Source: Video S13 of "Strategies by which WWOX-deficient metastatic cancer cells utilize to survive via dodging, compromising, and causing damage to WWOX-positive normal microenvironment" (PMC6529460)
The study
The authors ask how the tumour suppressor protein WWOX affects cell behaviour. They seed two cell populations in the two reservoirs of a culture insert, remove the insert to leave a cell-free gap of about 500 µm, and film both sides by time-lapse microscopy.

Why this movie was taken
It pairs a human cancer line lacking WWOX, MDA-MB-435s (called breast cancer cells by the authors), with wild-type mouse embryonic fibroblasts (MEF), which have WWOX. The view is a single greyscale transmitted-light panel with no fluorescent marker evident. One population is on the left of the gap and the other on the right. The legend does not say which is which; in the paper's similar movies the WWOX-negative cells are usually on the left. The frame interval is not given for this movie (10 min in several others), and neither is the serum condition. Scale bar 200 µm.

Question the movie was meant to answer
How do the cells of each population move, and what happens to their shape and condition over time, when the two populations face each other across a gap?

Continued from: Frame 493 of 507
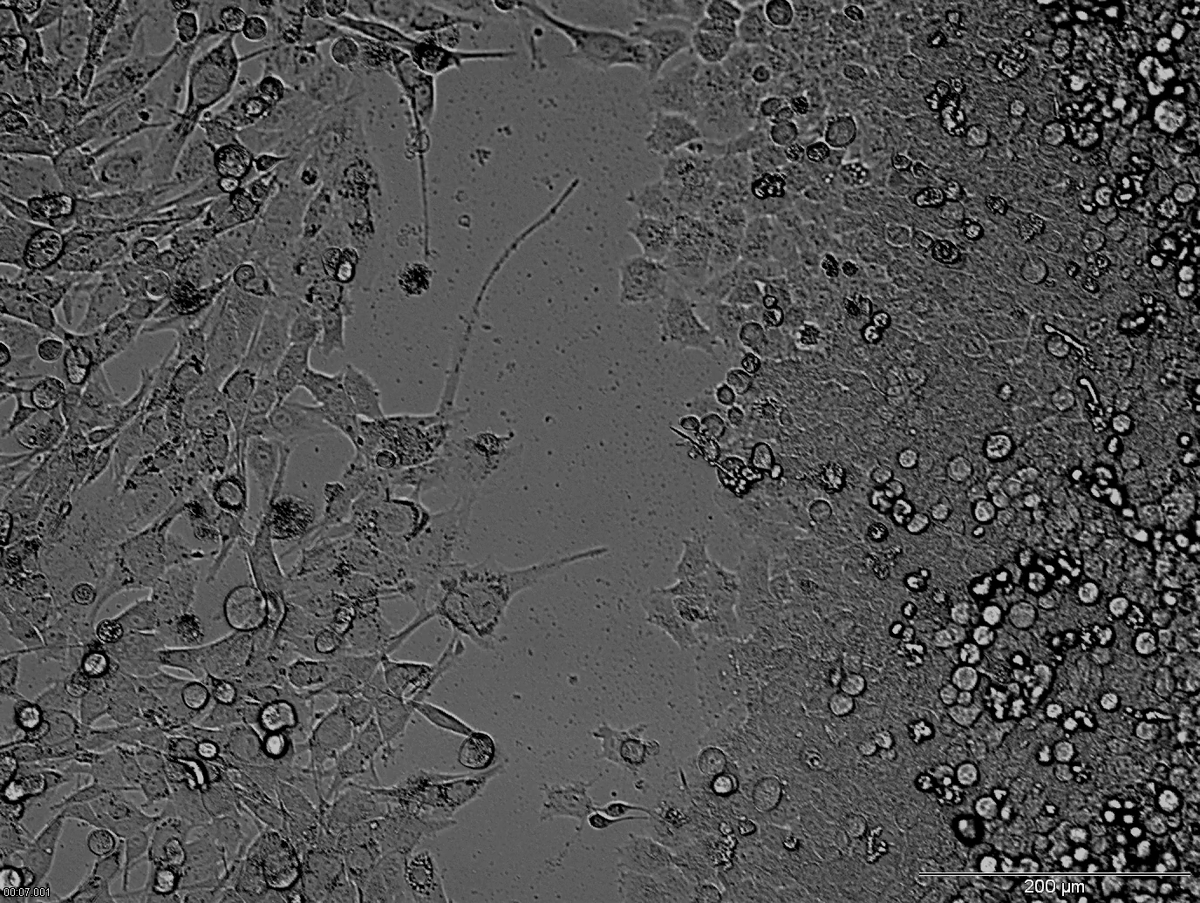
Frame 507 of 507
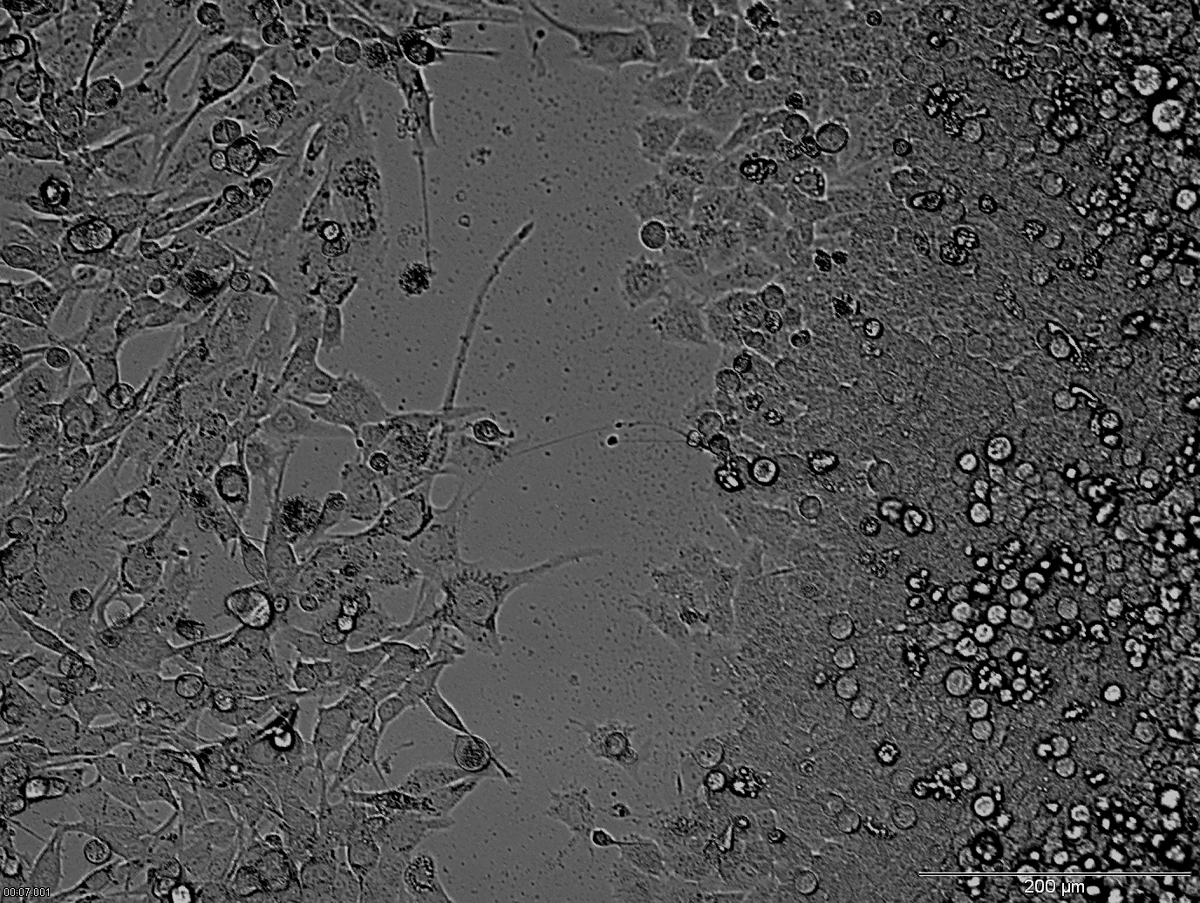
The gap stays open to the end as cells on both sides lose their grip, though a thin thread now reaches across it. From the ragged right-edge cells beside the apoptotic-looking clump, a fine flexible process trails into the gap with a small dark body at its tip. It swings to a new direction from one frame to the next, so it is not crawling over the substrate; it is probably a membrane tether or retraction fibre, loose in the medium. By the last frame, a second strand reaches a flat left cell; whether it joins the cells is unresolved.

On the left, the longest protrusion shortens by about 45 µm and thickens while its body stays put, so its adhesion failed without pulling the cell across. The clear swollen sphere becomes lobed, compact and bright, with small round bodies beside it, which suggests a dying, blebbing cell. A right edge cell also rounds up. Low in the gap, one of the two tailed bodies suddenly crumples to a grainy remnant, probably dying, while its twin stays tethered and the flat granular cell persists. The top fan remains spread beside its right neighbour, so contact brings neither uniform death nor repulsion.

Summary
The gap closes only partly, because cells must convert actin-driven spreading into lasting traction while keeping their adhesion. Only frame numbers are usable; the interval is unknown. Early on (frames 1–65), both populations flatten. The right one then advances as a connected, pointed-edged sheet, probably combining crowding with leader-cell traction, and its edge cells divide as it goes (clear at 182–193 and 379–400). It moves about 140–150 µm by frame 257, then slows and reaches roughly 180–240 µm. The left population advances unevenly, with cell bodies about 30–120 µm farther out, as loosely attached spindles. Individuals leave its edge, wander, turn or return, most clearly at frames 193–257.

From about frame 299, adhesion failure becomes prominent. Edge cells of both populations round up, and some divide, respread or die. First contact comes near frame 332–335, low in the gap: the right cell collapses at 343–345, and the left cell survives. Near the top, a left spindle touches a right leader at 356–357 and recoils at once, leaving the leader spread. Later contacts are variable: low in the gap, a right cell contracts and respreads while the left spindle rounds up and probably divides (421–459); the upper pair, apparently touching from about 459, stays spread. At frame 507 about 150–200 µm remain open through much of the gap, crossed by one unresolved thread.

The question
Partly. Frames 1, 65, 129 and 257 clearly show different movement: the right population advances cohesively, the left more individually and with less net gain. Both change from spreading to repeated rounding. Cells apparently die on both sides of the gap without visible contact: left cells at 299–335 and 383–405, right ones at 363–383 and 475–493. The larger change in condition is behind the right front, where bright round bodies multiply from about 257 and end roughly tenfold more numerous than in an equal strip of the left. The authors' legend says apoptosis occurs mainly in the wild-type cells; the accumulation fits that, but without a death marker the movie does not prove it. Frames 335–363 fit contact-induced collapse or repulsion, in one case of each partner, but 383–507 show no uniform response.

The right cells are probably the MEF: wild-type MEF form similar sheets in the study's other films. The movie cannot say whether WWOX or soluble signals cause any of this. In the study's wild-type versus wild-type film, the gap nearly closes and round bodies do not build up over time, but its interval need not match. Single-population and WWOX-restored controls are needed.

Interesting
1. A left escapee (round at 311–393) and a right leader (445–481) stay round without dividing, then bleb and break up, whereas right edge cells divide within about three to six frames of rounding. This could be death after mitotic arrest or adhesion loss. The sequence is clear, the cause unknown. A histone reporter with a caspase-3/7 sensor would separate these.

2. Left cells hold protrusions exceeding 100 µm while their bodies barely move (441–507). Reach may be uncoupled from traction, or rear adhesion may be too strong. I am confident in the behaviour, not the mechanism. Paxillin imaging, traction force microscopy and myosin inhibition could test it.

3. Round bodies accumulate over the right sheet as debris increases in the gap (257, 383, 507). Signals from the left cells may be killing them, crowding may be extruding cells, or the culture may be deteriorating, which could also explain the slowing fronts. I am fairly sure of the accumulation but not that the bodies are dead. Viability staining, lower seeding density, medium replacement and conditioned medium from each population would help distinguish these.

